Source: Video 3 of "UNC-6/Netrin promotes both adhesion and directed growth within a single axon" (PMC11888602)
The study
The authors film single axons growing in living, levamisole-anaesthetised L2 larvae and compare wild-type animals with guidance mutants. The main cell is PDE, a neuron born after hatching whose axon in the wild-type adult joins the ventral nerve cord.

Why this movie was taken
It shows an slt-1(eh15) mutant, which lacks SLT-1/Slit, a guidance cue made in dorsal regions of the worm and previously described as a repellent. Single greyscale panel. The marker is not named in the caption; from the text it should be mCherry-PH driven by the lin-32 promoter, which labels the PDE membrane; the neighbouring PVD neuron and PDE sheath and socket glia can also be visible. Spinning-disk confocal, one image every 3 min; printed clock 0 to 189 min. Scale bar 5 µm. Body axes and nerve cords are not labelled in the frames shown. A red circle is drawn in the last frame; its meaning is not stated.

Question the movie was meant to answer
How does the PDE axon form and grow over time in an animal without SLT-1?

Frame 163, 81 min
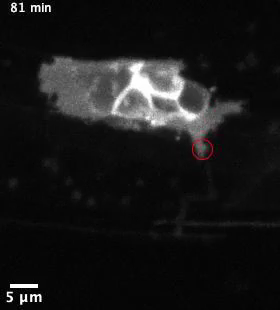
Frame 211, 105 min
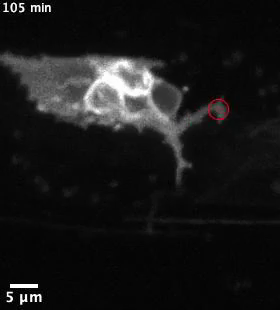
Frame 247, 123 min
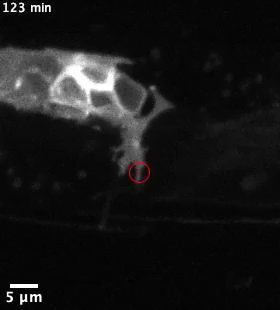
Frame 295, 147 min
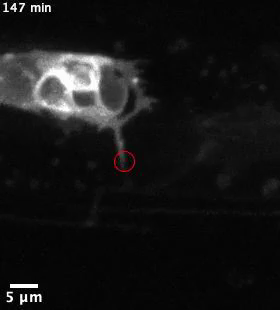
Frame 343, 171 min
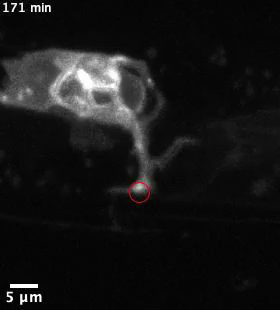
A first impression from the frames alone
A punctum persists for about two hours and becomes the attachment point of the loop. Seen: a bright dot stands off the rounded cell from about 69 min and recurs in nearly the same place beside that cell to 189 min, while spikes and sheets around it turn over within minutes. From about 123 to 135 min the old axial arm bends back toward it, and by 162 to 171 the smooth loop ends at it. Inference: it may be an anchor, such as the nascent tip of PDE's ciliated dendrite or a junction with socket or sheath glia. A midbody remnant or retraction bulb is also possible. If it is the dendrite anchor, the 'failed' axial axon arm may have been converted into, or captured by, a dendrite or glial contact.

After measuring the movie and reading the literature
Lasting membrane dot where a nerve-cell loop ends
In one worm lacking Slit, a tiny bright membrane dot stayed beside a neighbouring, probably glial, cell for two hours, and a side arm tracked by the authors as the early axon met it, parted from it twice, and ended in a loop at it; what the dot is remains untested.

The tests that would identify this dot cannot be run here: no junction, ciliary or midbody marker, no PDE-only label, no depth data and no later stage. What follows is one animal.

The dot itself is real. It stands off the rounded posterior cell at 43 of 43 time points from 63 to 189 min, near the resolution limit in size, while spikes and sheets around it turn over. After 117 min I had to seed it by hand. It stays about 4 to 6 um from the centre of the rounded cell, but my centre search started from the dot, so that constancy is partly built in. It sits on a stalk at 63 to 66 min and is almost free at 126 min, though the link varies in between. Its excess brightness is always positive but not constant.

The attachment is also seen, earlier than the first reader placed it. The posterior arm, which mostly carries the authors' tracking circle to 117 min, overlaps the dot at 84-96 and 111-123 min and is away from it at 99-108 and 126-129. From 135 min contact is present in 19 of 19 points, thinning to its weakest at 180 min, and a dorsal arc also meets the dot. A dorsal signal appeared briefly before, at 90-93 and 117 min. Chance overlap in the flat image is not excluded.

What the dot is cannot be told. Retained membrane is the simplest reading. A nascent neuron-glia junction would suit the dorsal site and the two converging arcs, and resembles the embryonic amphid vertex; midbody parts can also lie at dendrite tips. The counts speak against a general mechanism: no loop ended on a dot in any of 6 other animals. One of them, unc-6; slt-1, had a free dot, ventral and later lost to view. None was seen by eye in wild type, though noise and saturation make absence weak. A madd-2 animal had an outer arc without a dot, so the loop may not need one.

Fig 3A shows both structures unmarked, and the text read describes only ventral reorientation. What is added is narrow: in this animal the early side arm was not fully withdrawn and ended as a lasting loop at a dot that was there first. That an axon arm became a dendrite is a guess.

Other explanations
Identity of the dot, exclusive of the best explanation (45%):
1. Nascent sensory-organ junction or dendrite anchor, about 20%. For: dorsal-posterior site compatible with the adult dorsal dendrite; two arcs converge there from 135 min. Against: no marker; 0 of 6 other animals have a dot as loop end; none seen in wild type; nearly free at 126 min; the Video 4 dot is ventral.
2. Midbody remnant, about 20%. For: C. elegans midbodies can be released and phagocytosed or move to apical sites and dendrite tips. Against: on the free outer face; no parent division seen; not engulfed in 2 h.
3. Other, about 15%, including an autofluorescent granule (under 5%; sharper than nearby granules early and stalked at first).
Separate doubts about the attachment: chance overlap in projection for the final contact, about 20%; loop made by glia and not PDE, about 30%, since the marker labels all these cells.

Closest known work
Nearest opened: PMC6400498, amphid neurons and glia form a rosette whose vertex becomes the anchored dendrite tips. Same: a stable neuron-glia point that could hold a process. Differs: embryo, many neurons, PAR-6/DYF-7 markers.
PMC6983721 (opened): midbody components gather at sensilla rosettes and dendrite tips; embryo, marked.
PMC5087666 (opened): embryonic midbodies are released and phagocytosed; no neurite attachment in passages read.
PMC8221789 (opened): amphid/phasmid dendrite anchoring and glial channel; no PDE passage returned.
PMC11888602 (source, opened): axon reorientation, not the dot or loop.
Abstract only: PMC11473597 (migrasomes), PMC3680500 (SAX-3 in PDE).
Left as new: one live postembryonic example, in the PDE cluster, of a side arm ending at a long-lasting membrane dot. Eight searches found no such account; that is not proof of absence.

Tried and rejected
Automatic tracking failed at 117-120 min. Automatic free-dot detection in the other movies was dominated by noise and granules, and missed the main dot when attached, so it supports neither presence nor absence. Granule control clean only early. Dot-to-cell distance is partly circular because the centre search was seeded from the dot. Substrate tracking uses ventral granules that may be at another depth, so moving with the cell rather than the substrate is not established. Tests needed but not possible here: ciliary, junction and midbody markers; PDE-only membrane label; z-stacks; follow-up to L4; more slt-1 animals.

